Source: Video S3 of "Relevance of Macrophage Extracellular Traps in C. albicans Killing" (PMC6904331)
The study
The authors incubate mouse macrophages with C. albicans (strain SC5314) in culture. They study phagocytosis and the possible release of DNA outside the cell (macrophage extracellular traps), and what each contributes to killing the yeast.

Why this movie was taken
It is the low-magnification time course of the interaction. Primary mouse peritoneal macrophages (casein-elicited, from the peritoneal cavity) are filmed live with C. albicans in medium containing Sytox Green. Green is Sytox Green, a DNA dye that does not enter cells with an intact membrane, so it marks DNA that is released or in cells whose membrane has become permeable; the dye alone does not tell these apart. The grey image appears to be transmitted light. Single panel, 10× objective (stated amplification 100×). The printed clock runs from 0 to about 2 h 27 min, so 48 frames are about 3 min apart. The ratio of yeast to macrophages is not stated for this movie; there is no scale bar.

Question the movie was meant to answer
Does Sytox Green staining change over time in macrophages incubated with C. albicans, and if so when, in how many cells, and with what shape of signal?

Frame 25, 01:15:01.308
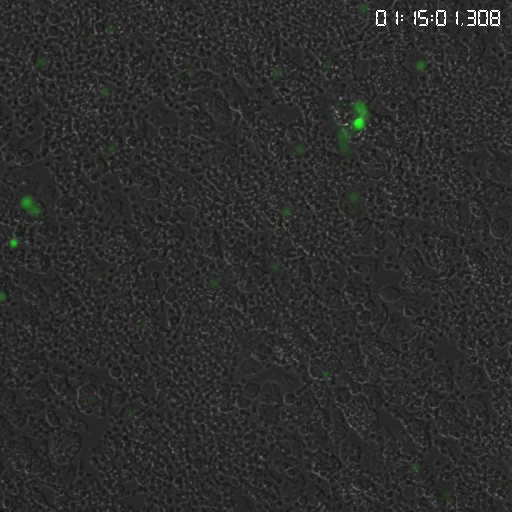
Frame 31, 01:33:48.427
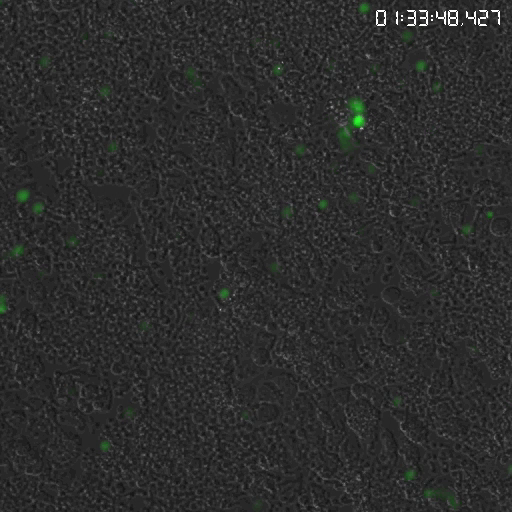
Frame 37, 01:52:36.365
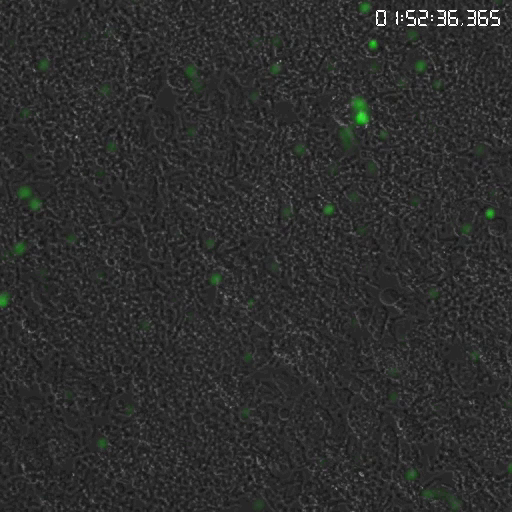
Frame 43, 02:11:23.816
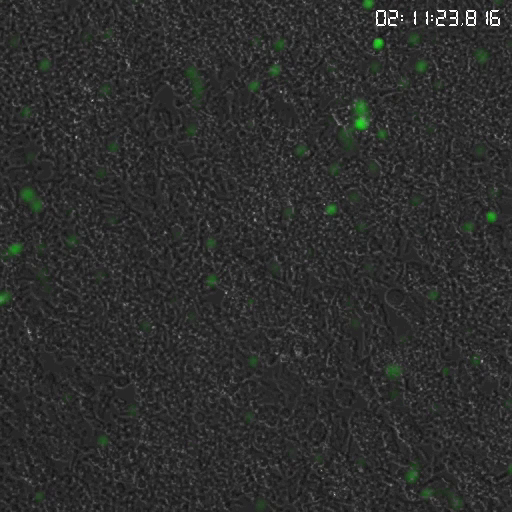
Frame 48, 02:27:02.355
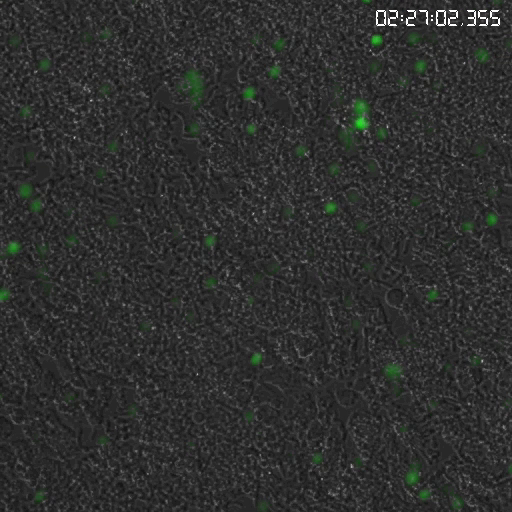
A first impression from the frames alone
One DNA signal grows for about an hour, first in length, then in width. Frames: a faint nucleus-sized Sytox Green signal lengthens to about three nuclei while staying about one nucleus wide. From about 2 h 17 min it widens and becomes patchy, with soft edges. Nearly all other signals stay compact. Established: Sytox Green binds any accessible DNA, and macrophages are reported to release chromatin. Inference: slow spilling of decondensed chromatin fits best. The elongated shape at a cell margin could mean DNA drawn out by a moving neighbour or by growing yeast filaments rather than actively ejected. Several dead cells leaking in sequence remain possible.

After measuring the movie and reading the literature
One DNA-dye patch among macrophages slowly grows
In one spot of a film of mouse macrophages with Candida yeast, a nucleus-sized patch of DNA dye grew into a long and then wider patch over about 80 minutes, but the film cannot tell one cell spilling its DNA from several touching cells that become stained one after another.

What cannot be done comes first: no nuclear dye, membrane marker, DNase step or uninfected film exists for this patch, so where the DNA lies and how many cells it came from stay untested.

The growth is real. A faint nucleus-sized Sytox Green spot appears at frame 22 (about 1 h 06). From frame 28 to 40 its length goes from 12 to 44 px; from 44 to 48 its area rises from 482 to 704 px while length does not grow. Of 28 signals matched between frames 30 and 48, only this one at least triples in area. Neighbouring signals keep their size, so focus is not the cause of the widening.

One part of the description needs care. The codec erases dim green, and a late frame dimmed to an early total looks nearly as short as observed at frame 35. Some lengthening is therefore dim signal rising into view. The shape does change relative to the head at frames 28-30, and a new left lobe appears at 45-47.

The evidence on mechanism points both ways. Early, two spots about 14 px apart describe the patch fully, as two neighbouring nuclei would. Late, it fits like a simulated smooth ribbon, not like three spots. The head does not fade when tracked, and the total, second of 58 objects, lies above every compact signal. That favours several cells, unless loosened chromatin binds more dye. A chance chain of three positive cells occurs in 16% of random fields, so it is possible but not expected. A touching pair elsewhere in the film lengthens simply by merging, and a smooth arc at lower right ends as two compact spots with a fading bridge. Shape at 10x is a poor guide.

I put spread chromatin from at least one cell at 43% and touching cells in turn at 39%: no real decision. The single-cell version is narrower still.

The 40x film shows an abrupt change in the one blob followed, not slow growth. The source paper describes puffball, comet and strand shapes and variable kinetics from these films, and prints this patch unmarked in Fig. 4.1A. Fixed elongated structures are in its Figs 2 and 3. Gradual staining and then DNA release is known in monocytes with the same yeast. What is left as new is one time course, of low interest without higher magnification.

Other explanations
1) Several touching cells or nuclei becoming dye-accessible in turn, about 39% (my first choice before the added tests). For: separate second peak in frames 29-30; final total 17,602-18,302 depending on mask, second of 58 objects after the old cluster and above every compact signal; median 2,911. A real touching pair in this movie merges and so lengthens. The lower-right arc, smooth in frames 28-38, ends as two compact spots with a fading bridge. Against: late spot fits are ribbon-like; with 58 randomly placed sources only 16% of simulated fields contain a chain of three within 15 px (cells are not randomly packed, so a rough guide). No cell outlines could be matched. The different timing of head and middle is weak evidence: my first figure used frame 34, a dim frame; from 33 to 38 the head rises 2.1-fold and the middle 1.8-fold.
2) DNA of a dead cell drawn out by a moving neighbour or by filaments, about 13%. For: rounded cell beside it in frames 26-36, line-like structures at its lower end from frame 38. Against: stretching alone gives no fivefold total and no left lobe (inference).
3) Display or focus artefact alone, about 5%. The codec floor inflates length, but the lobe, the rising total and constant neighbours remain.

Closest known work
PMC6904331 (source; passages and Figs 1-4 opened): nearest. Same movie, same class, variable kinetics including puffball to comet. Left as new: only the time course of this one patch (length first, late width, rising total).
PMC5233719 (passages opened): human blood monocytes with C. albicans, live; nuclei enlarge and stain faintly over 2-4 h, then in several cases DNA is suddenly released. Same: gradual staining then release. Differs: cell type, sudden release, 40x.
PMC3934966 (passages opened): mouse J774 and peritoneal macrophages with C. albicans give Sytox-positive fibres at 180 min; some structures belong to several macrophages, live and dead. Differs: passages read give endpoint images.
PMC6138659 (passages opened): neutrophil chromatin swells, then the membrane ruptures, over about two hours. Differs: cell type, stimulus, resolution.
PMC8732379 (passages opened): time-lapse of Sytox Orange in THP-1 cells; different stimulus; population counts.
PMC4072798 (search result only): C. albicans lyses macrophages by pyroptosis, another cause of staining.

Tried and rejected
Drift and focus as cause: rejected. Codec floor as sole cause: rejected, but it inflates length. Onset at frame 28: it is frame 22. Fading of the head as a sign of spilling: the fixed-ROI fall (3,271 at frame 38 to 2,011 at 48) came from the head moving 5-6 px; tracked, it does not fade. Spot fits as a count of nuclei: two spots early, ribbon-like late, so no count; the earlier fits with a wider spot had suggested three or four. Integrated signal as a cell count: compact signals vary too widely. Grey outlines: the high-gain view saturated and gave nothing usable. Repeat in Video 4: not found.

